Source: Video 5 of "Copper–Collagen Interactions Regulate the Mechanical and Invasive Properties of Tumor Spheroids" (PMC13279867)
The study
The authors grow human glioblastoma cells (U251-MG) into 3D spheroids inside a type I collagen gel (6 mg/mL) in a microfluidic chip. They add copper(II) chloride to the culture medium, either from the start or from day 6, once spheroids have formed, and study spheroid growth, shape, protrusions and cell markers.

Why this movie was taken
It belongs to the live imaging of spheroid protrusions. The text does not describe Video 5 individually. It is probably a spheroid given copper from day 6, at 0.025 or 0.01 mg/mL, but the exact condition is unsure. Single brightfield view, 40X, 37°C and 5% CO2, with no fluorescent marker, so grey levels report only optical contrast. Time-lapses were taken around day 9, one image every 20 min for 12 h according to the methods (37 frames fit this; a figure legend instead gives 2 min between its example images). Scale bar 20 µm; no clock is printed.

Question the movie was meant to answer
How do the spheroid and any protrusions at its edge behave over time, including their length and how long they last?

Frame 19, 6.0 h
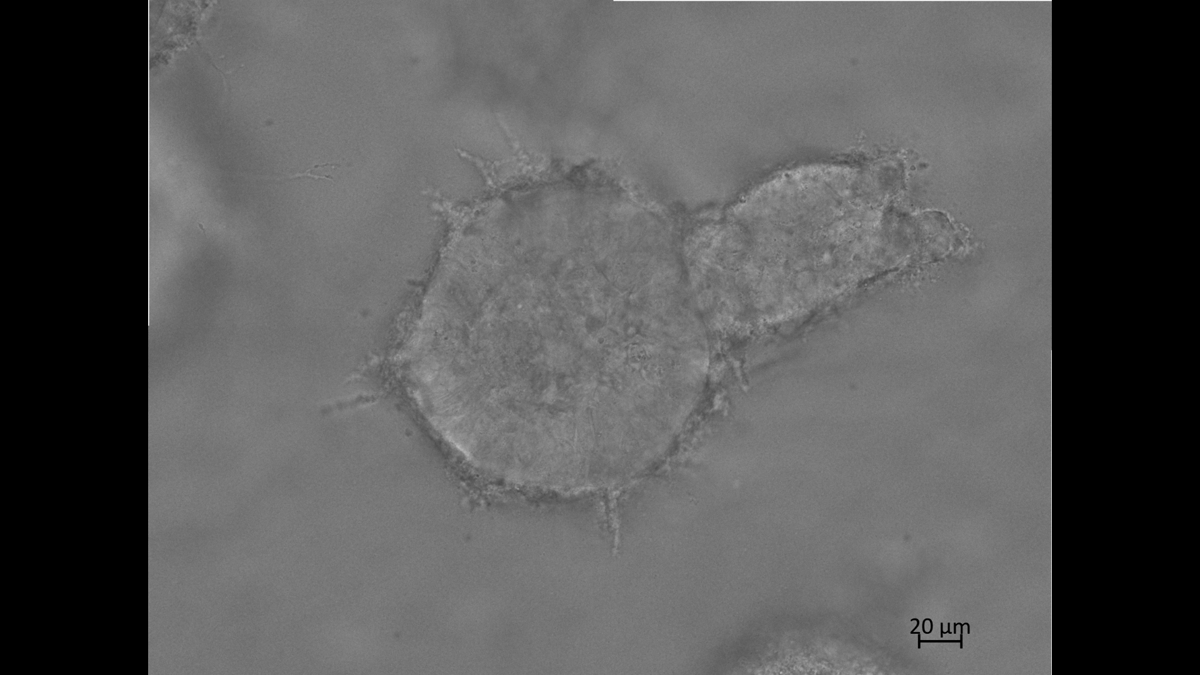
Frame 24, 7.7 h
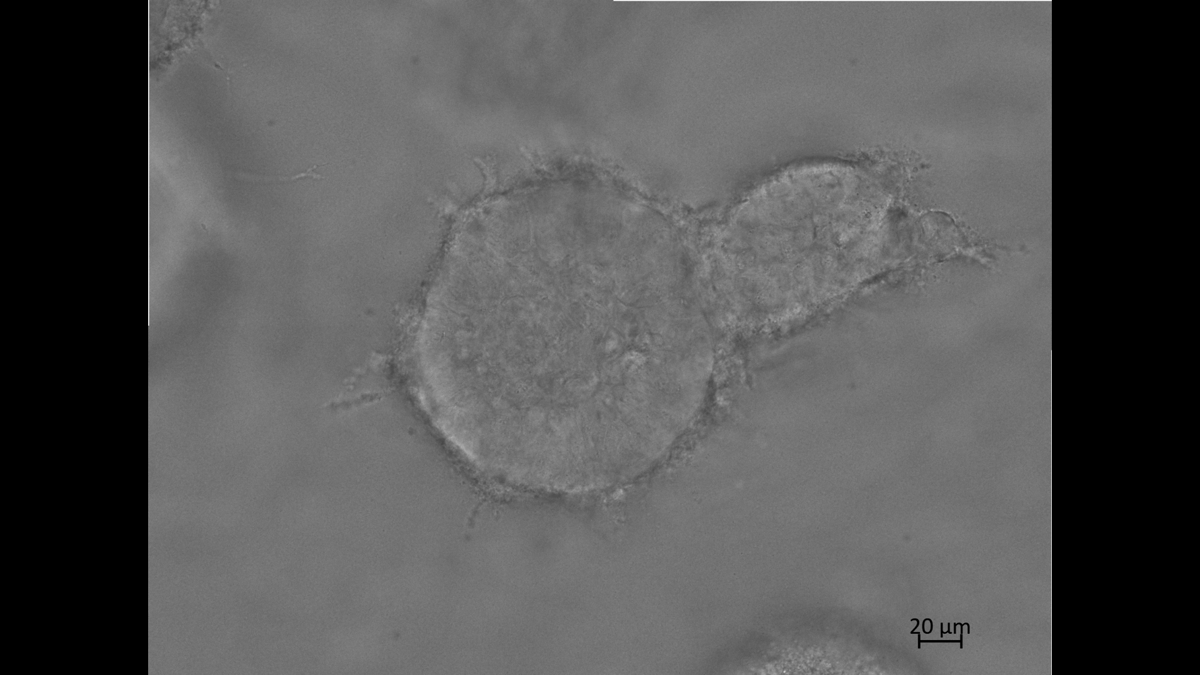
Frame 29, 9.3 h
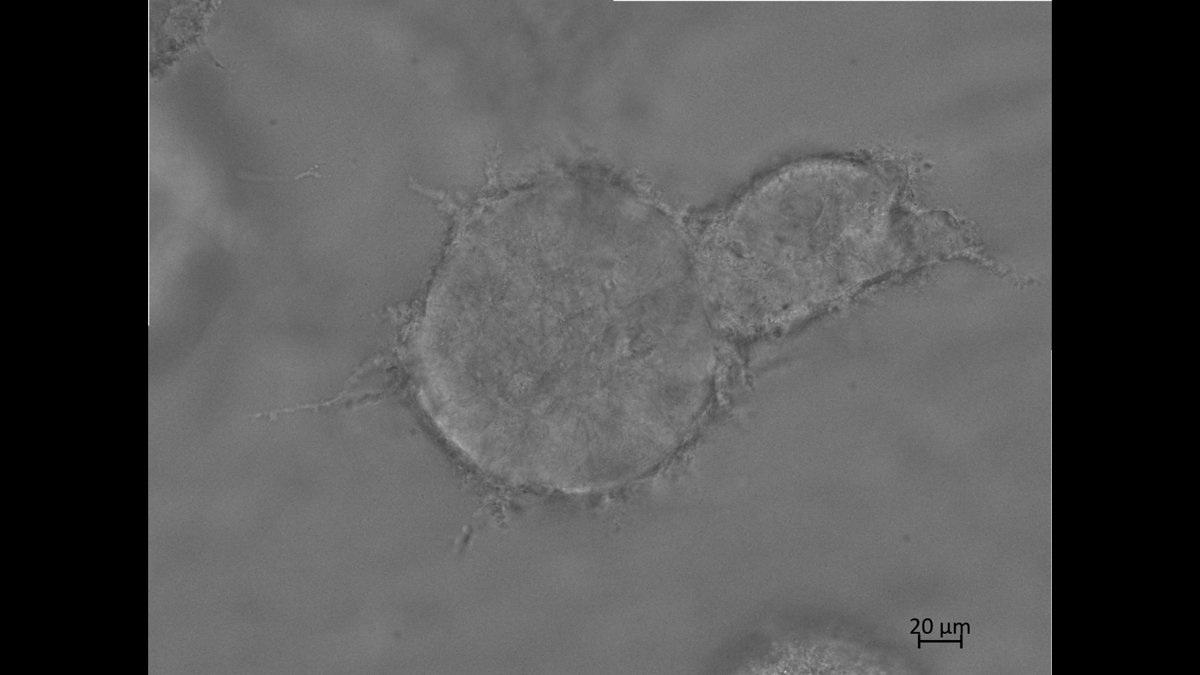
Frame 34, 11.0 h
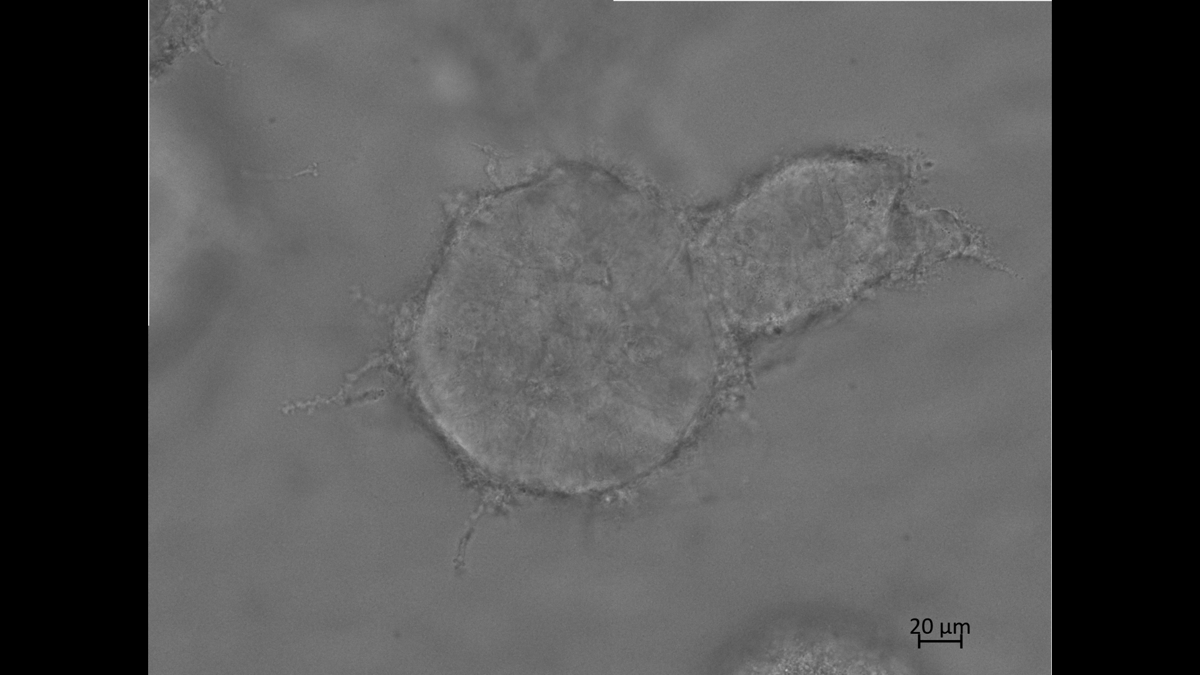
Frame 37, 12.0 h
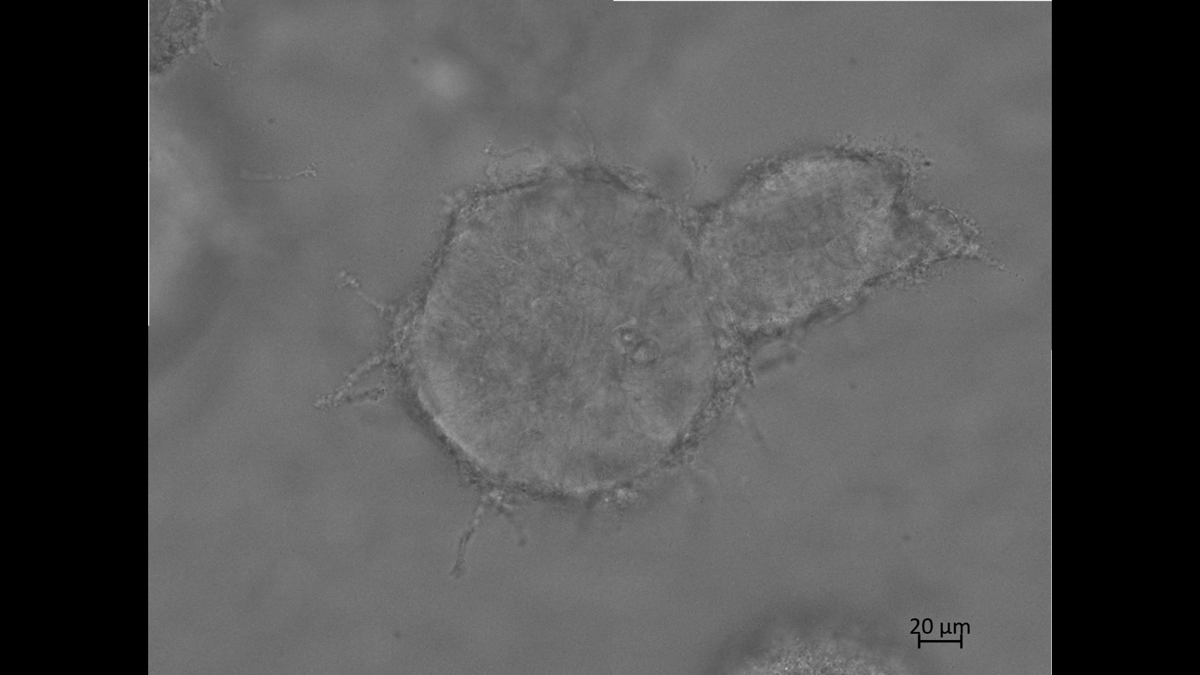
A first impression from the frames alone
A beaded process runs alongside an older shaft and then far beyond its end, in bursts. Seen: the beaded process angles onto the line of the old shaft, passes its end and grows from about 40 to 80-85 µm from its own root by 10.3 h, with slips back. The shaft does not regrow. A thin distal strand is already beyond the shaft's end at 8.0 h, when its join to the beaded process is unclear. The extension therefore could have begun from the shaft and been joined by the neighbour, although the later frames favour a continuous beaded process. Beyond the shaft, the new path seems to run at a slightly different angle from the track the shaft held at 0-1 h, which argues against simple reuse of that tunnel. Inference: the shaft, or collagen aligned by it, guides the newcomer until it passes the end. The two differ in optical contrast, so they may lie at different depths and never touch.

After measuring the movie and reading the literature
A cell process bends and overtakes an older one
Once in one movie, a thin beaded process at the edge of a brain-tumour spheroid reached the tip of an older, shrinking process in the flat image, bent there, grew about 50 µm past it and then collapsed; without depth, what steered it is unknown.

Glioma spheroids in collagen constantly push thin processes into the gel and pull them back. Was one process here steered by an older one? The decisive tests, depth and collagen imaging, do not exist for this movie, and the rate of similar bends elsewhere was not counted. The cause is therefore untested. What follows is one event.

The event is real. On the rim opposite the lobe, a dark process about 57 µm long shrinks to about 19 µm and never regrows. A beaded process from a neighbouring point crosses towards it, and a difference image shows it reaching the shaft's end at 7.3 h, before anything lies beyond. By 8.0 h a strand extends past, having gained about 20 µm in 20 minutes. After a small slip it reaches 77-81 µm from its root by 10.3 h. Drift is smooth and too small to explain this.

The first account needs changes. The newcomer does not run alongside the shaft. It approaches at 37-52 degrees and bends by 29-43 degrees near the shaft's end. It later collapses, from 79 to 53 µm in one interval and to 38 µm by 12 h. An earlier approach at 4.3-5.7 h put a side branch on the shaft in projection and withdrew. So one of two approaches overtook.

The elbow at the shaft's end suggests a local cue, but several measurements cut against firm claims. Strand and shaft keep opposite brightness, so they may lie at different depths. The join is faint at 7.7-8.0 h, under two standard deviations of background, and the same test fails at 8.3-8.7 h, so a sprout from the shaft remains possible. The earlier approach bent in frame 16 but hardly in frame 15, so it supports neither guide. The strand's line differs from the early track by about 7-12 degrees and several µm, which argues against reuse of that tunnel. It also runs straight for 50 µm with no shaft beside it, so the gel is at least as good a candidate as the shaft.

None of the four other movies showed overtaking, though they were searched unevenly. Processes approach one another in the control and in Video 3. A lower-rim process here extends with no companion seen.

The source paper pools protrusion number, length and persistence, and shows no such encounter in Figures 3 and 4 or the text read. Supplement images could not be seen. Following a neighbour's shaft is known for axons, turning along a fibre for fibrosarcoma protrusions, and following axons for glioma microtubes. At best this is one more example of a familiar behaviour.

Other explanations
1. Chance overlap in projection (about 35%). FOR: opposite contrast throughout, strand +0.04, shaft -0.07 to -0.09, as expected on opposite sides of focus; crowded rim; n=1; no base rate. AGAINST: elbow at the shaft end; side branch dark like the shaft (-0.04 and -0.08, frames 16 and 18), but the nearby distal part of that process was equally dark (-0.04), so this is weak.

2. Strand sprouted from the shaft and was joined by the neighbour (about 12%). FOR: faint link, strand close to the shaft tip at frames 24-25. AGAINST: diagonal already at frame 23; 3.8 µm off the shaft axis; later frames show a continuous beaded process.

3. Reuse of the early tunnel (<5%). AGAINST: about 7-12 deg different and 6-9 µm off after drift.

4. Drift, focus or video artefact (<3%). AGAINST: smooth drift of 4-6 µm in total, while the tip moves 20 µm in 20 min.

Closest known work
Nearest: PMC5478281 (opened in passages), axon shaft zippering. Same: a newcomer can adhere to and follow a shaft at small angle, or cross at large angle. Differs: axons; here a 37-52 deg approach and no long shared segment.

PMC5662575 (opened in passages): single HT-1080 protrusions turn, even by 90 deg, to follow a fibre, or retract. Differs: a visible artificial fibre as guide.

PMC7226329 (opened in passages; review): about 20% of glioma tumour microtubes follow axons. Differs: axons, not sibling processes.

PMC13279867 (source, opened): pooled measures only.

Search hits not opened: PMC4593642, PMC9103681.

Left as new: one example, in a glioma spheroid in collagen, of a process bending at a withdrawing sibling's tip in projection and passing it.

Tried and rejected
- Reuse of the old tunnel: rejected on angle and offset.
- Sprouting from the shaft: weakened by frame 23, not excluded.
- Gel orientation from background texture: unstable angles, coherence 0.02-0.37, unused.
- Contrast sign as depth: a hint only; frame-17 side-branch value contaminated by bright flanks and dropped.
- Bend of the earlier approach as support for gel guidance: dropped, frames 15 and 16 disagree.
- Companion needed for extension: a lower-rim process extended in frames 22-37 with no older shaft seen beside it.
- Not run: base rate of sharp bends away from shafts; dense search of the other movies.

